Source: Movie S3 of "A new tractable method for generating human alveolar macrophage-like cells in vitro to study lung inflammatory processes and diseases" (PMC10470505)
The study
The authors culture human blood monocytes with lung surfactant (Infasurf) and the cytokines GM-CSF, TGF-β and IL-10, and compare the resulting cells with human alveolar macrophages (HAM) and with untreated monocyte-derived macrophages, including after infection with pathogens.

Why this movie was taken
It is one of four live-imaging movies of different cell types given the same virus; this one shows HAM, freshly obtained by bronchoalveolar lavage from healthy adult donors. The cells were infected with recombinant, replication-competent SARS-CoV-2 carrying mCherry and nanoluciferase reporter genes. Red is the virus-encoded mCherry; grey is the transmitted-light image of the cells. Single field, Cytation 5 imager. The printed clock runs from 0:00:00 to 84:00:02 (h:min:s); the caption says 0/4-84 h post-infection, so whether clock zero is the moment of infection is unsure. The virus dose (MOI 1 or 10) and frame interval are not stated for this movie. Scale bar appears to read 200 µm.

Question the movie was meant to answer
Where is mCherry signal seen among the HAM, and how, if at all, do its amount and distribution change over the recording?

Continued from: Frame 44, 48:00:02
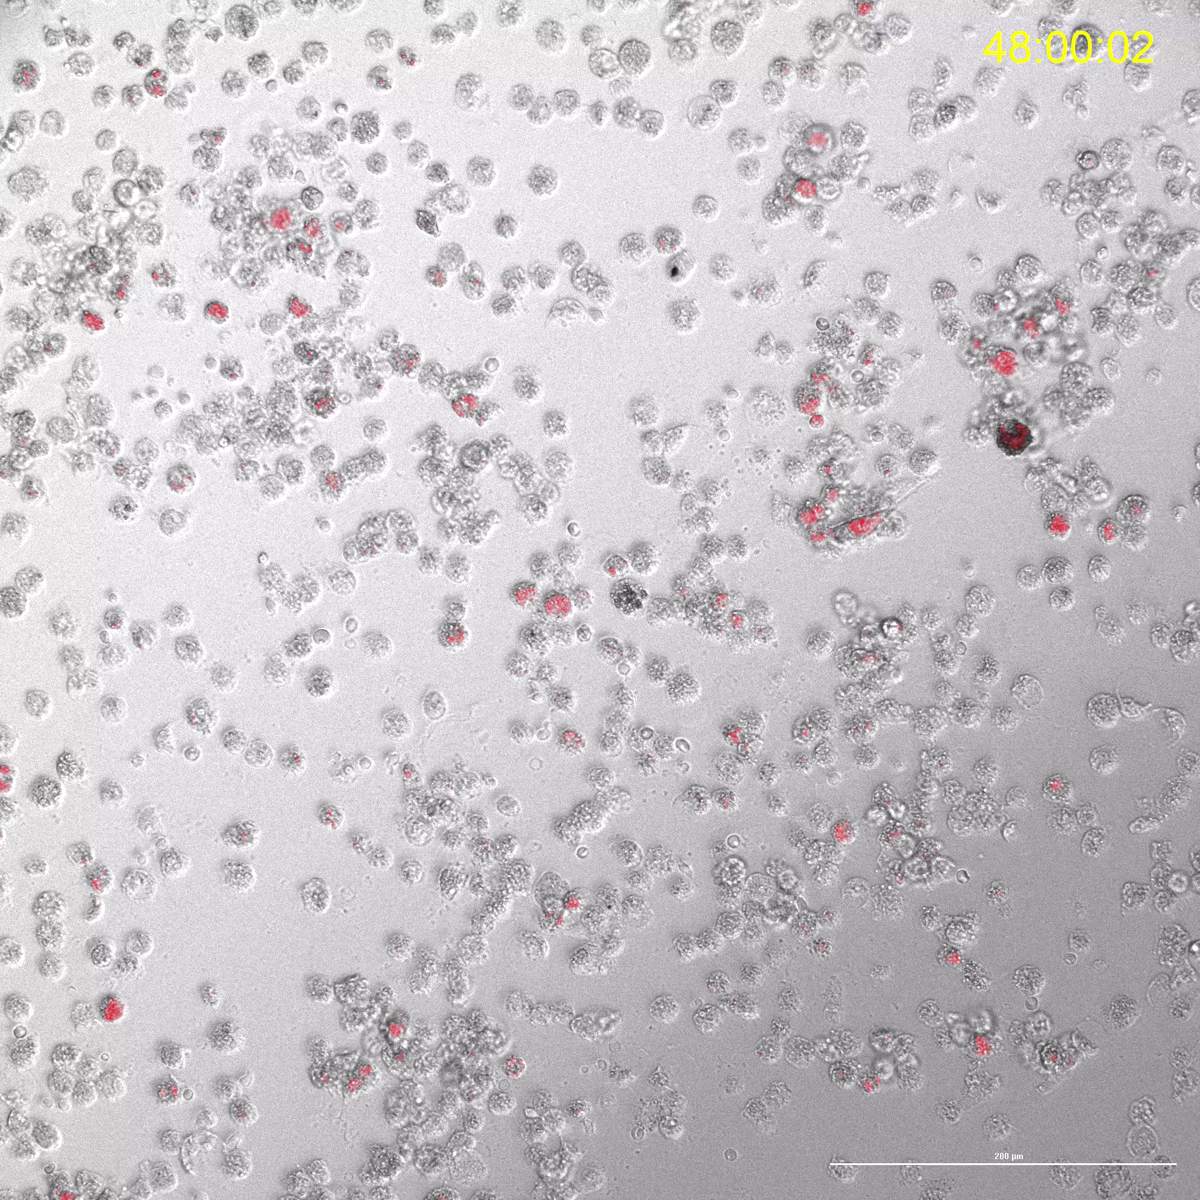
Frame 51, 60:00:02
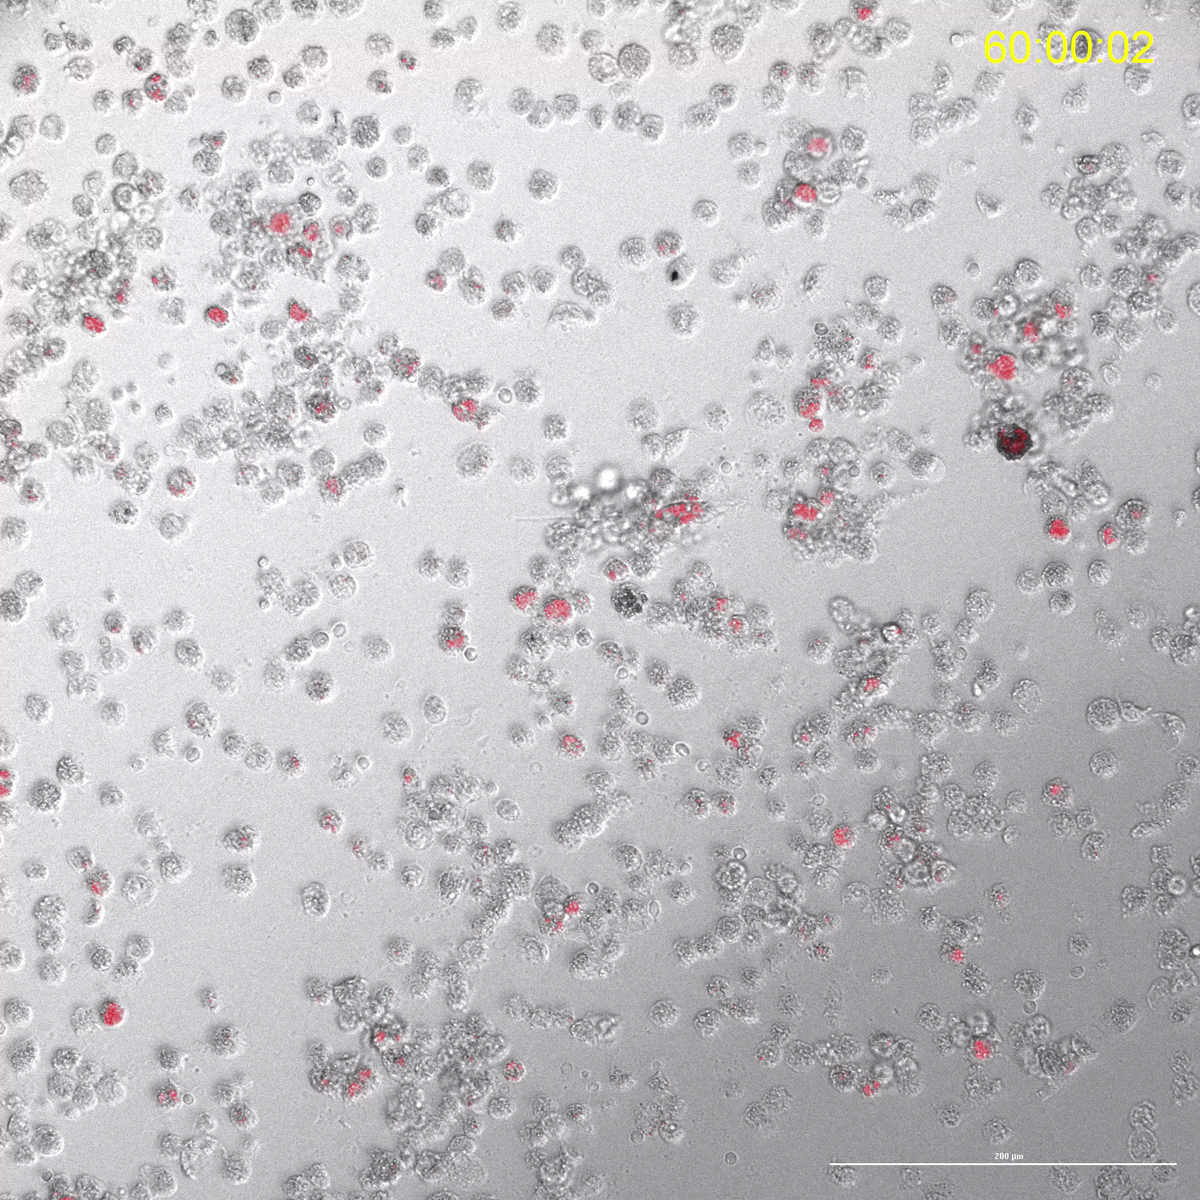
The macrophages have been rearranged into a new, piled-up aggregate, and one loaded cell appears to have moved with them. The elongated mCherry-channel-positive cell has left its clump, and a similar spindle-shaped cell now lies about 100 µm away in the aggregate, beside fine, straight processes. At the same time, a large clump on the aggregate's far side has almost disappeared, leaving scattered cells. The simplest reading is that the motile cell crawled across, attached to those neighbours and pulled them together by contraction. The path was not recorded, and detached cells could have drifted in, though single cells nearby barely moved, which argues against general flow.

In the spindle cell, coarse granules lie around a clear oval, probably the nucleus, so the signal still looks vesicular. In the small clump that showed faint specks at 48 hours, a compact bright patch now lies about 15 µm away with roughly twice their signal, while matched cells elsewhere did not change. Granules gathering, a loaded cell turning into focus or late viral expression could explain this local gain. Elsewhere, loaded cells keep similar signal beside dark neighbours, so there is no convincing viral spread by 60 hours.

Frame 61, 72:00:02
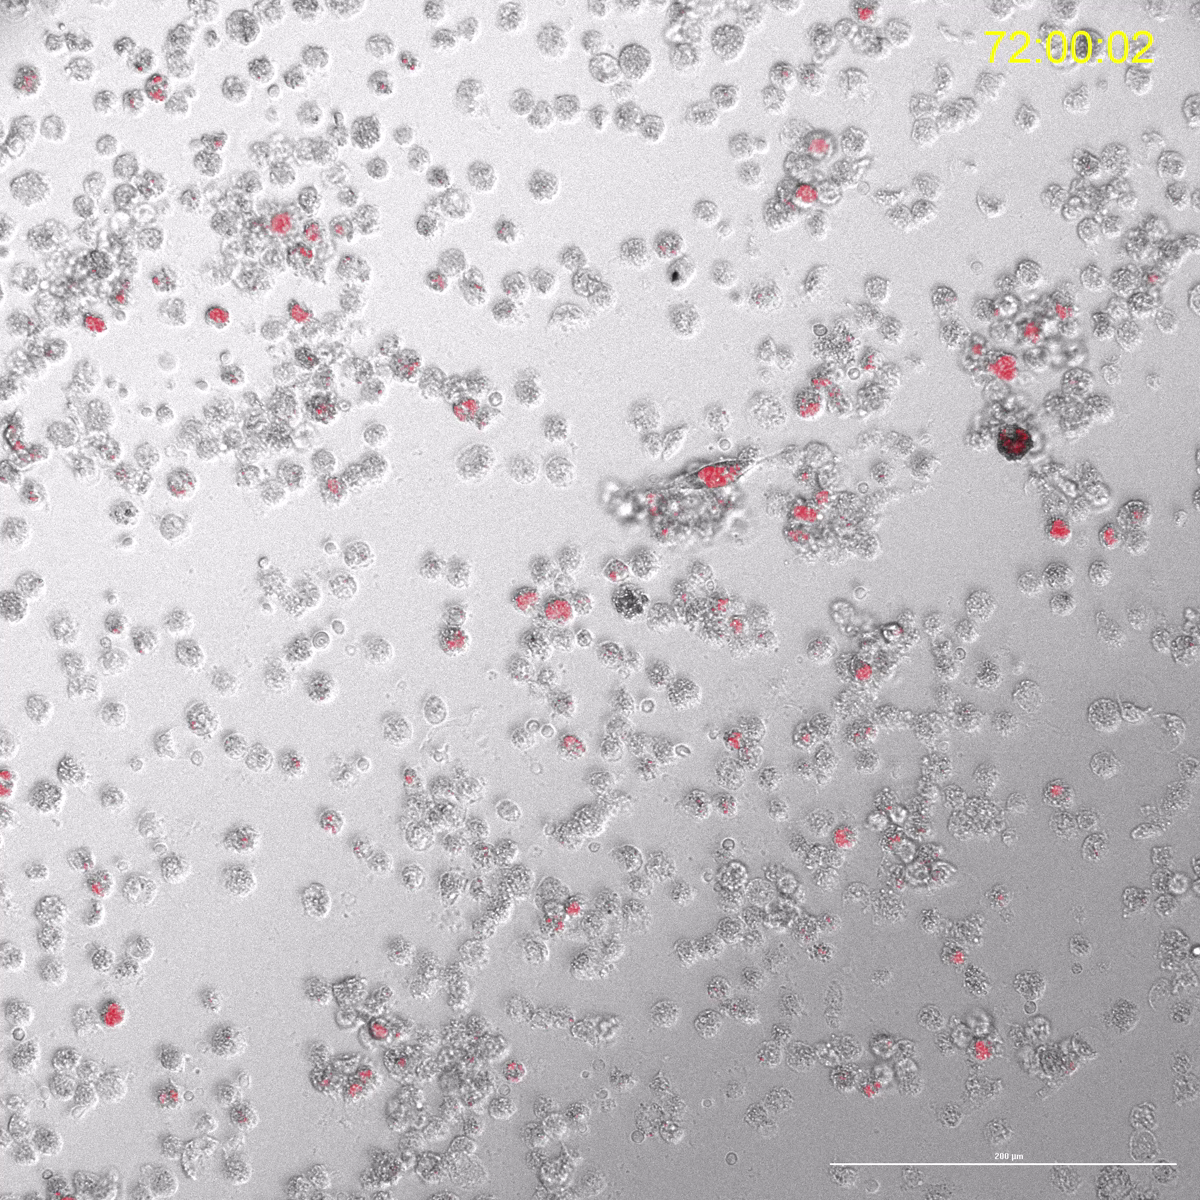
The motile, loaded macrophage may now be towing its aggregate toward the neighbouring clump. The spindle-shaped cell and the pile behind it have shifted roughly 30 µm, while nearby single cells hardly moved. The aggregate has become more compact, its trailing straight process has gone, and the spindle cell sends a long, tapered process to the clump ahead. Moving together while neighbours stay put favours crawling and contraction over drift: probably actin-driven protrusion and adhesion in front, with actomyosin pulling in the rear.

Its mCherry-channel signal is about 20% stronger and denser, and the clear oval is no longer obvious, but it stays granular. Cell narrowing and better focus could explain this; taken-up cargo or weak expression cannot be excluded. Faint specks now seen within the aggregate may be exposed old cargo, though weak new expression is possible. The compact patch in the small clump has also strengthened, by about half, while matched cells elsewhere stay the same.

The small signal-bearing body noted at 36 hours has gone from beside its loaded neighbour, perhaps engulfed or detached. Elsewhere signal remains largely in the same cells, so neither viral spread nor widespread lysis is evident by 72 hours.

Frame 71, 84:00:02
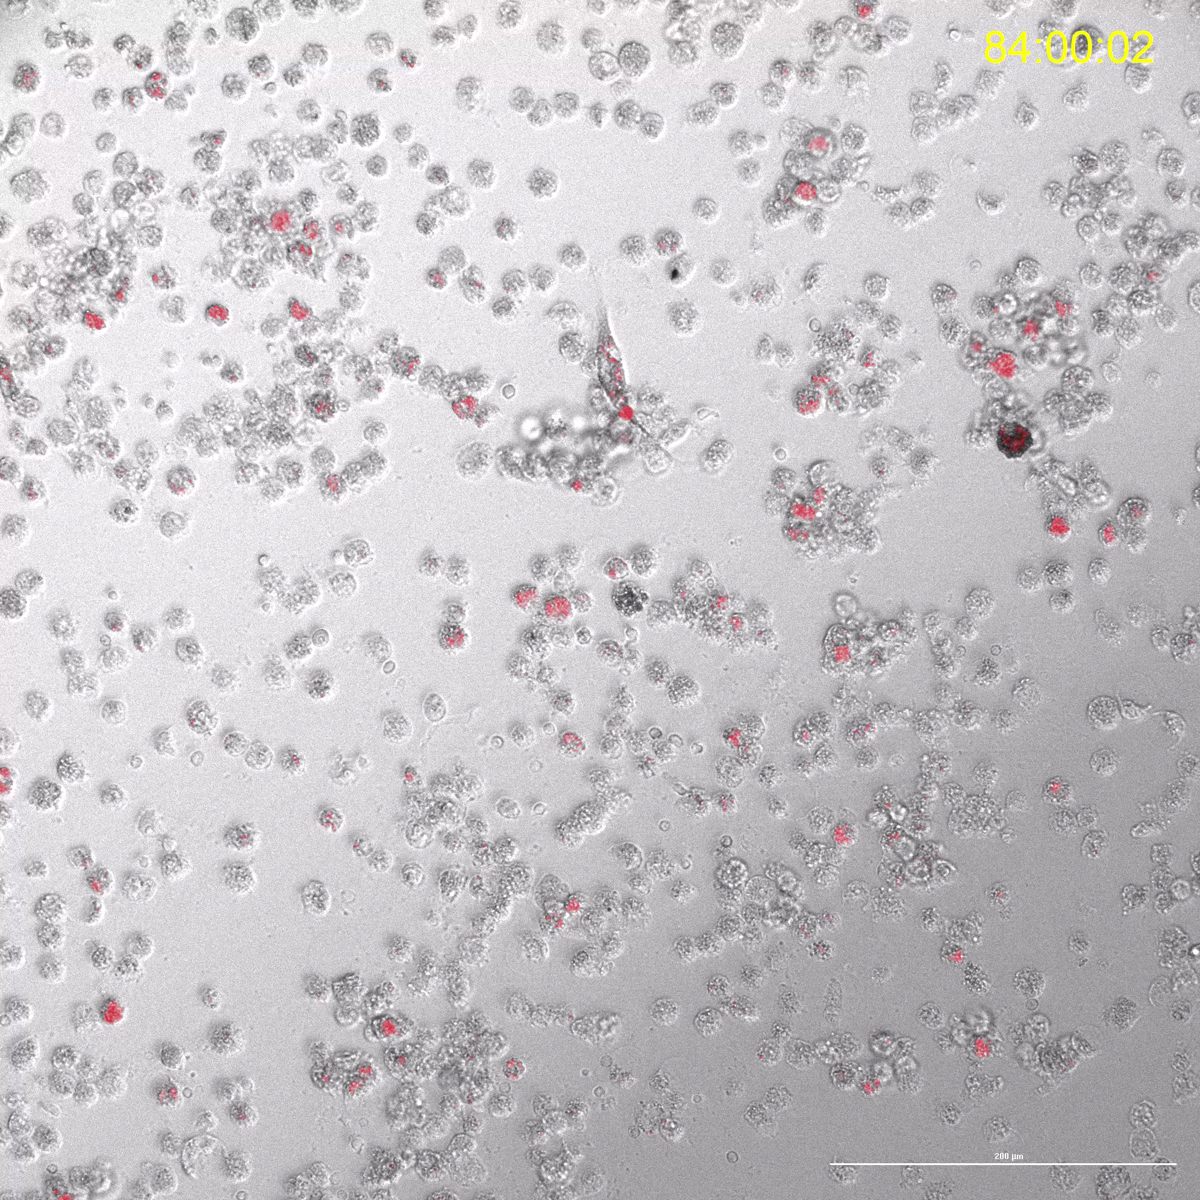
The motile, loaded macrophage has turned through roughly a right angle: having reached toward one clump at 72 hours, it now lies about 90 µm away, pointing away from both its old path and that clump, and the aggregate has shifted about 70 µm with it. Loss of the front adhesion, then repolarization of actin protrusion, would explain the turn. The aggregate has loosened into recognizable round cells and appears to have gathered single cells in its path, while most others hardly moved.

Within the spindle cell, granules now line a clear oval, with one compact bright body at its base. Together they carry about a third less signal than before, so the brightening by 72 hours was not a steady build-up of reporter; changed focus, spreading or shed cargo could explain the loss. The bright body may be redistributed cargo, a separate fragment or isolated new expression.

The small clump's patch has gained slightly more and now shows roughly four times the signal of its faint specks at 48 hours, the clearest local rise. Near the field's edge, another elongated loaded cell has apparently crawled about 40 µm. Elsewhere, signal persists in the same minority beside dark neighbours. Over 84 hours, cargo moves with cells without convincing viral spread; an uninfected control would be needed to separate autofluorescence from low, non-spreading expression.

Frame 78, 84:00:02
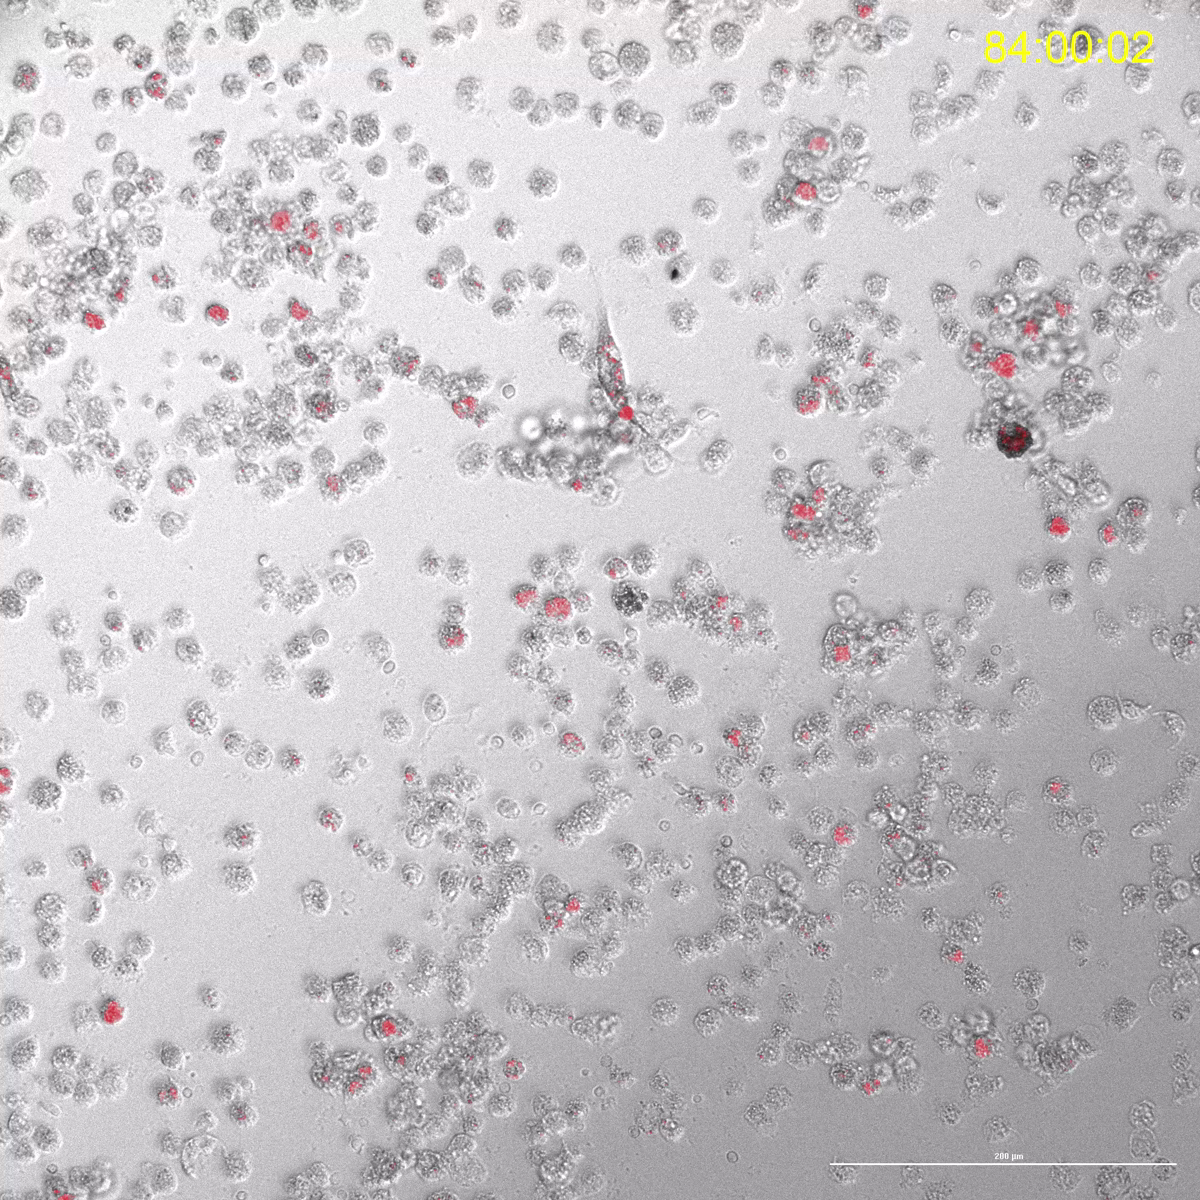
The macrophages show no change here, because the printed clock still reads 84:00:02 and every cell, fine process and mCherry-channel granule lies where it did: this is the final time point repeated. The stillness therefore does not mean that the spindle-shaped cell has stopped crawling, that its aggregate has settled or that the cells have died.

It also adds no evidence about the virus. The answer to the movie's question still rests on the earlier comparisons: granular signal in a scattered minority of macrophages from the start, an early drop partly confounded by changed imaging, then persistence beside dark neighbours, with the main changes in distribution probably coming from cells that moved and a few local gains. That is not the pattern expected of spreading infection, but low, non-spreading expression cannot be separated from autofluorescent or engulfed cargo by this movie alone.

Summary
Human alveolar macrophages engulf and digest airway material, storing what resists digestion in lysosomes. A productive infection would be expected to make mCherry rise in cells and appear in new ones. In the study's Vero E6 recording it does: a few evenly filled cells at clock zero become many by 24 h, and signal covers the field by 48 h. Here, a scattered minority of macrophages carry coarse, granular signal at clock zero, and many faint specks dim or vanish by 12 h. Transmitted light and field position change at that same step, so part of the drop may be imaging. mCherry resists acid quenching (PMC3931630).

From 12 to 84 h, mostly the same cells keep their signal beside dark neighbours, and most macrophages stay rounded, granular and in place. Without a viability dye, still cells cannot be called healthy, but widespread lysis is not visible.

One loaded cell, its identity inferred between images 12 h apart, probably moves throughout: about 30 µm by 12 h, 85 µm more by 24 h, into another clump by 36 h and a new aggregate by 60 h, then with that aggregate to 84 h. Crawling and contraction probably drive this.

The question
The mCherry-channel signal lies in a scattered minority of macrophages, from specks to coarse clusters, some around a dark nucleus-like space. Allowing for the brighter background, total visible signal falls about 40% from 0 to 12 h, then stays within a few per cent to 84 h. That plateau argues against progressive bleaching or clearance. Distribution changes mainly because loaded cells appear to move, with a few local gains.

The movie answers partly. It shows no convincing spread, but not what the signal is: autofluorescence, engulfed reporter or low viral expression. AML cells, grown from blood monocytes, show similar clusters, so cargo inhaled in the lung is not required. Granularity does not exclude expression, because cells can deliver their own mCherry to lysosomes. An uninfected control and a known infection time are needed.

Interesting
1. A loaded spindle cell accompanies a moving, compacting aggregate (60–84 h), turning by roughly a right angle and shifting about 90 µm in the last 12 h. It may tow its neighbours by actomyosin contraction. Movement together is clear; towing is moderately likely. Its signal roughly doubles from 24 to 72 h, then falls by a third, which suits changing shape or focus better than steady expression. Frequent imaging with an actin marker and myosin inhibition would test towing, and lineage markers would check that it is a macrophage.

2. One small clump brightens about fourfold, from faint specks at 48 h to a compact patch at 60 h that strengthens to 84 h, while matched cells stay constant. This could be late viral expression, granule clustering, refocusing or an arriving cell. The gain is clear; confidence in expression is low. Z-stacks, viral RNA staining and a replication inhibitor would separate these.

3. Pigment and signal do not match: one dark cell carries clear mCherry-channel signal throughout, while another shows little. Macrophages may store different cargoes, or carbon may mask fluorescence. The contrast is clear; its cause is uncertain. Spectral imaging of uninfected cells with lysosomal and lipofuscin stains would test it.

